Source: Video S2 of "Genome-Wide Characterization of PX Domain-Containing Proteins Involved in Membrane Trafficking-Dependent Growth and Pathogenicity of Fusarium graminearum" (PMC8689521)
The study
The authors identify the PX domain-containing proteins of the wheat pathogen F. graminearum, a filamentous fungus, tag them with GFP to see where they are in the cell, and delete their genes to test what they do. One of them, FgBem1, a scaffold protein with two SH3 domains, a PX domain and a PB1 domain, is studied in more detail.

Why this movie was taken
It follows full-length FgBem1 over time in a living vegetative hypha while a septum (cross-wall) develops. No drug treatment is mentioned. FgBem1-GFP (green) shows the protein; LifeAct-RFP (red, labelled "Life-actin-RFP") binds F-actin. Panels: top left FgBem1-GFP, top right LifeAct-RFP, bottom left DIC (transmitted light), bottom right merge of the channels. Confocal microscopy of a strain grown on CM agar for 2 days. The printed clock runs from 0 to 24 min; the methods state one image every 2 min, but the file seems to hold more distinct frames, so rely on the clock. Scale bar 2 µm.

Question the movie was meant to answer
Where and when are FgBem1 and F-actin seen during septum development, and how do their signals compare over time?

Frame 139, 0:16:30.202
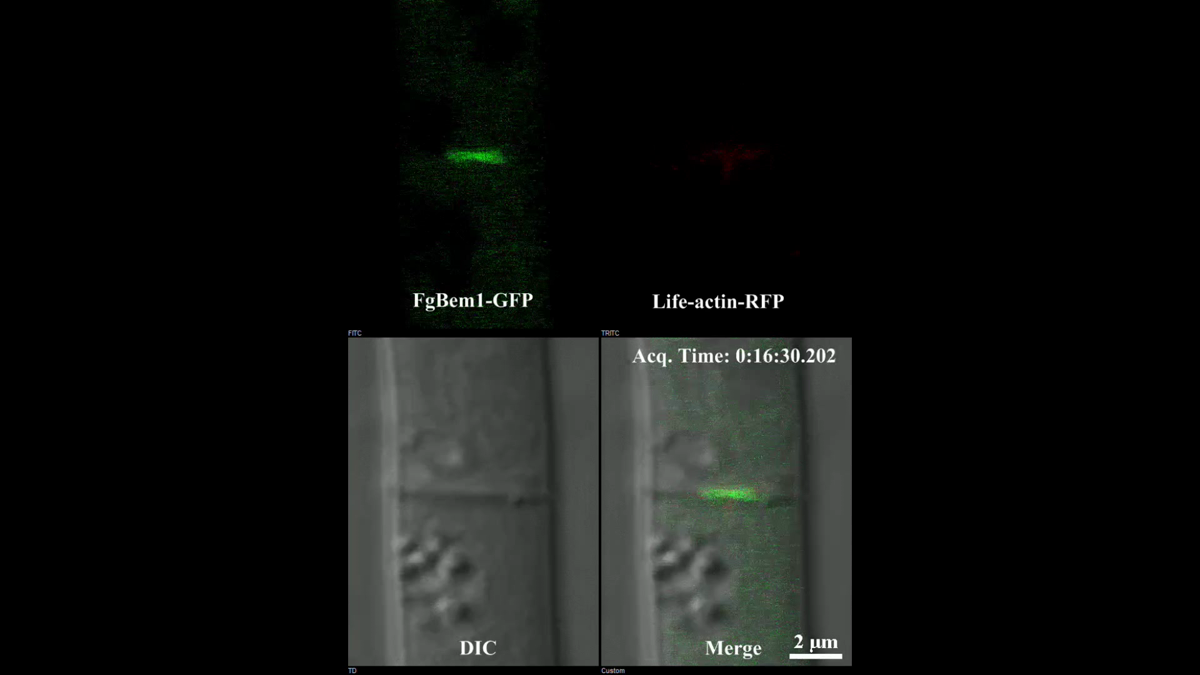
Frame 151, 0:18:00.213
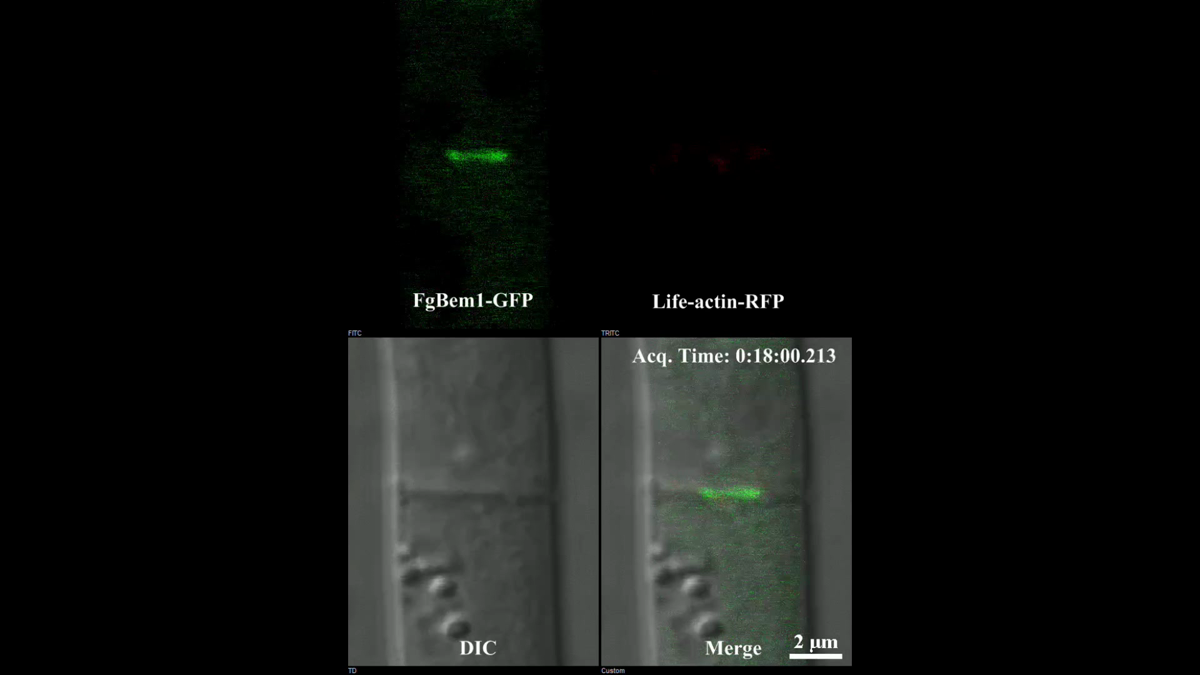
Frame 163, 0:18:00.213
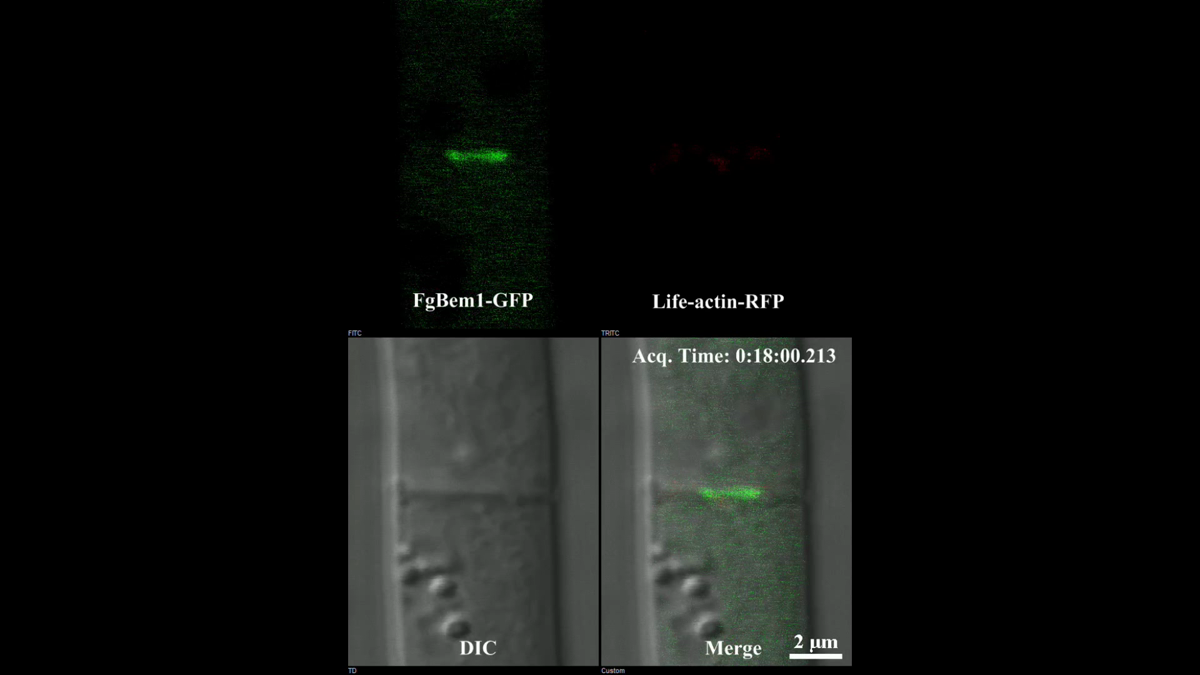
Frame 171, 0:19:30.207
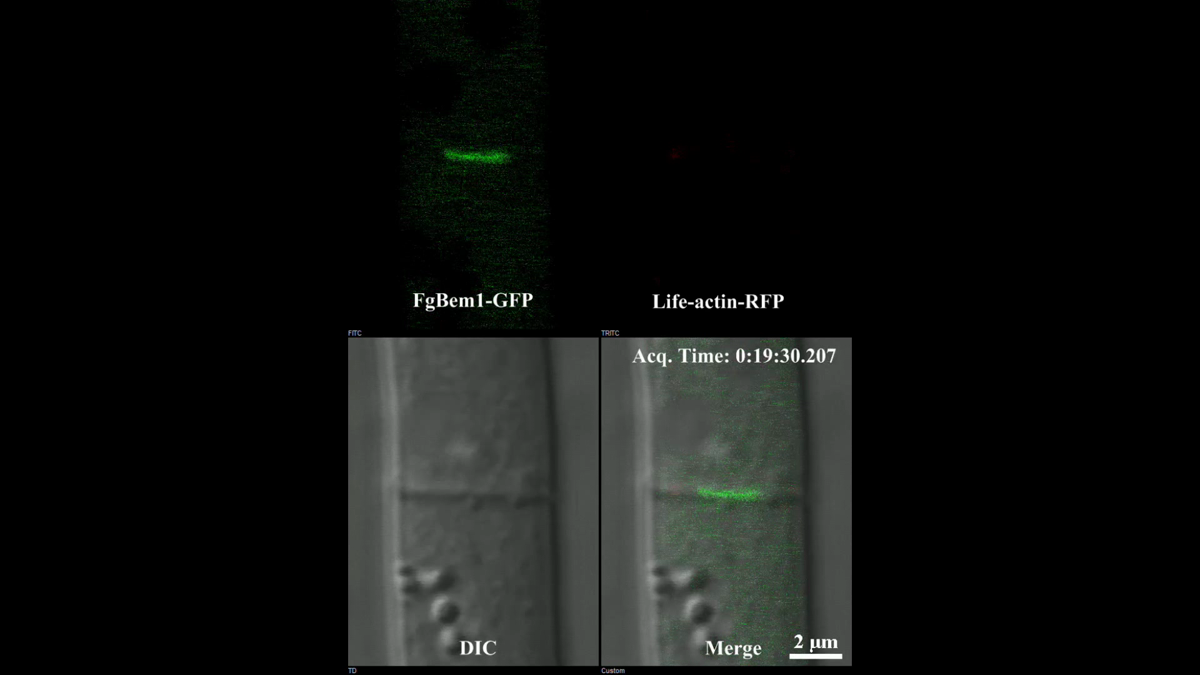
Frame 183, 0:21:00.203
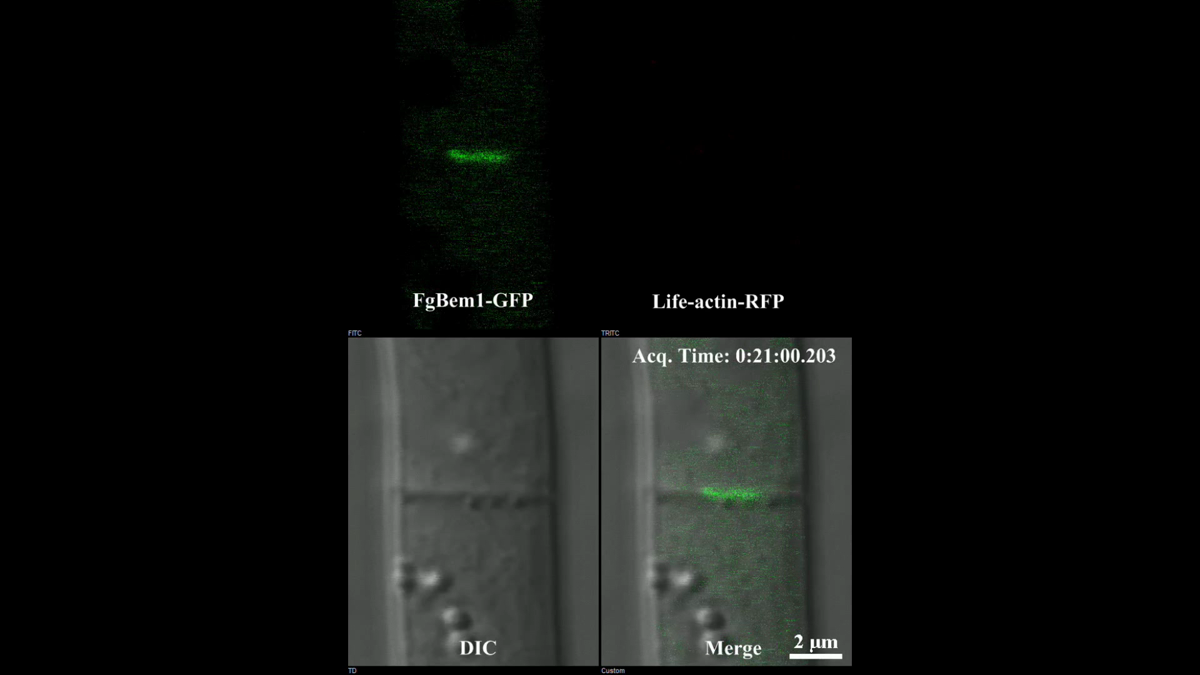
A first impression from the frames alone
Late actin structures recur at the middle of the septum and project from opposite faces. In the frames, a LifeAct spur leaves the middle of the septum toward the granule side at 16.5 min. At 18 min one of the clearest remaining specks is again at the middle on that side. At 22.5 min, after actin had almost vanished, an oblique strand about 1 µm long crosses the dim middle of the FgBem1 line, mostly on the other face. The shared central position suggests one site, which the earlier notes treated as separate events. The inference is short actin cables passing through or nucleated at a central pore, with changing direction. Formins are known to build both rings and cables in fungi. Endocytic patches or organelle-bound actin just out of plane are alternatives.

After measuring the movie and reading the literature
Late actin flash beside a finished fungal cross-wall
After the actin ring that builds a fungal cross-wall had almost vanished, one bright actin strand about 1.3 µm long appeared near the wall's centre in one image (1 of 3 septa filmed) and was gone 1.5 minutes later; the late actin specks as a group were no more central than chance, so a single source at the centre is not shown.

The test the claim most needs came out against it. If one central site made the late actin, the late pieces should cluster at the middle. From 18 minutes on, 3 of 11 pieces lie in the central quarter of the wall, as chance would give (P = 0.54); after 19.5 minutes it is 1 of 5. The tests for a pore strand, z-stacks, rapid imaging and formin or fimbrin markers, cannot be run on this file.

A fungal cross-wall is built behind a contracting actin ring that vanishes when the wall is done. The movie holds 17 images, 1.5 minutes apart. At 16.5 minutes a spur does leave the centre towards the granules, but it is joined to the remaining bar of actin. At 18 minutes the bar has broken into six pieces spread over the wall. Septal actin falls steadily through both images. The plain reading is a ring coming apart, and a closing ring leaves its last actin centrally. Yeast rings shed micron-scale bundles as they contract; the cause here is untested.

The 22.5 minute object is different. Septal actin had dropped to almost nothing, rose about 22-fold for one image, then fell again. It is about 1.3 µm long and oblique, two-thirds above the FgBem1 line, its weaker tail crossing the line. It is also in the merge panel, with little matching green and steady focus. FgBem1 dips at the centre and still does so once actin is gone; the paper's 3D view shows FgBem1 around a hole. The tail crosses slightly to one side of the dip. Crossing is seen only in projection; passage through the pore is inference.

It was seen in 1 of 3 septa. Two septa of a strain lacking the FgBem1 PX domain show no such burst, at most a 1.39-fold rise, though the strand would still be found at that pixel size. That strain and its fading make it an imperfect control.

The paper says actin goes, 'leaving only a few patches occasionally'. Figure 5 dimly shows the spur and the 18 minute speck, but seems to end before 22.5 minutes. The nearest study, in Neurospora, has formin and fimbrin leaving after septation, against lasting nucleation; the formin partner BUD-6 staying at finished pores keeps the idea open.

Verdict: probable ring dismantling, plus one unexplained late actin event in one hypha.

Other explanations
Common central site nucleating cables (first reader's reading). For: central x at 16.5 and 22.5 min (offsets 0.00 and +0.23 to +0.46 µm), near the FgBem1 dip. Against: 3 of 11 late pieces central, as expected by chance; nothing central at 21 and 24 min; a closing ring leaves its last actin centrally anyway; 3 of 15 in ΔPX septa. About 10%.

Endocytic patches flanking the septum (for the 22.5 min event). For: in N. crassa fimbrin patches flank both sides of the developing septum; the source mentions occasional patches; small specks occur along the walls. Against: elongated, and brightest late object (peak 130; other late non-septal blobs, smoothed, 15-24); N. crassa fimbrin disappears after septation. About 35%.

Organelle or vesicle carrying actin, possibly smeared by moving during the scan. For: DIC shows changing small bodies beside the wall at 18-21 min; head-and-tail shape. Against: no matching DIC body evident at 22.5 min. About 25%.

Artefact (bleed-through, focus, display, splice). Against: present in the merge, little GFP in the strand, steady DIC sharpness. Under 5%.

Lifeact-stabilised remnants. Lifeact prolongs the septal ring in A. nidulans; may contribute at 16.5-18 min but does not explain a new object at 22.5 min.

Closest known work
PMC4011870 (opened), nearest on this question: N. crassa septum development. Same: constricting ring, fimbrin patches on both sides. Differs: formin ends as the innermost third of the plate and disappears, and tropomyosin, myosin, formin and fimbrin disappear after septation; no late central strand in the passages read. It counts against lasting nucleation at the pore.

PMC8689521 (source; opened): same movie; occasional leftover patches noted, without position or shape, and without the 22.5 min reappearance.

PMC5077295 (opened), fission yeasts: actin bundles expelled from contracting rings, like the 16.5 min spur in scale and timing; different organism.

PMC3265482 (opened), N. crassa: BUD-6 stays as a ring at finished pores over 4 h; formin BNI-1 reaches septal plugs after injury. Makes nucleation plausible; no actin strand shown in the passages read.

PMC4860496 (opened), A. nidulans: Lifeact prolongs the ring; no post-ring strand in the passages read.

PMC12422587 (opened) and PMC10023807 (opened): no late septal strand in the passages read.

Left as new: only the single bright strand at 22.5 min, after ring loss.

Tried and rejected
Copies of one acquisition counted as time points: rejected, 17 images only.

Bleed-through, focus loss, channel shift: rejected as the cause.

Central recurrence: not supported. Main movie 3 of 11 (P = 0.54), after 19.5 min 1 of 5 (P = 0.76); ΔPX septa 3 of 15 (P = 0.66). The S3 measurement does detect their central rings at 16.5-19.5 min. Small counts: modest enrichment is not excluded.

S3 too coarse to see a strand: rejected, the main strand survives downsampling. Its different strain and fading remain.

Weak analogue: right ΔPX septum at 19.5 min, a central bulge about 1.4 µm across the wall, within remaining ring actin.

Could not be run: z-stack or fast imaging for pore passage; formin, tropomyosin, fimbrin or vesicle markers; a second wild-type FgBem1 septum with LifeAct.

Literature searches for actin at mature septal pores found none; the index covers open titles and abstracts only.

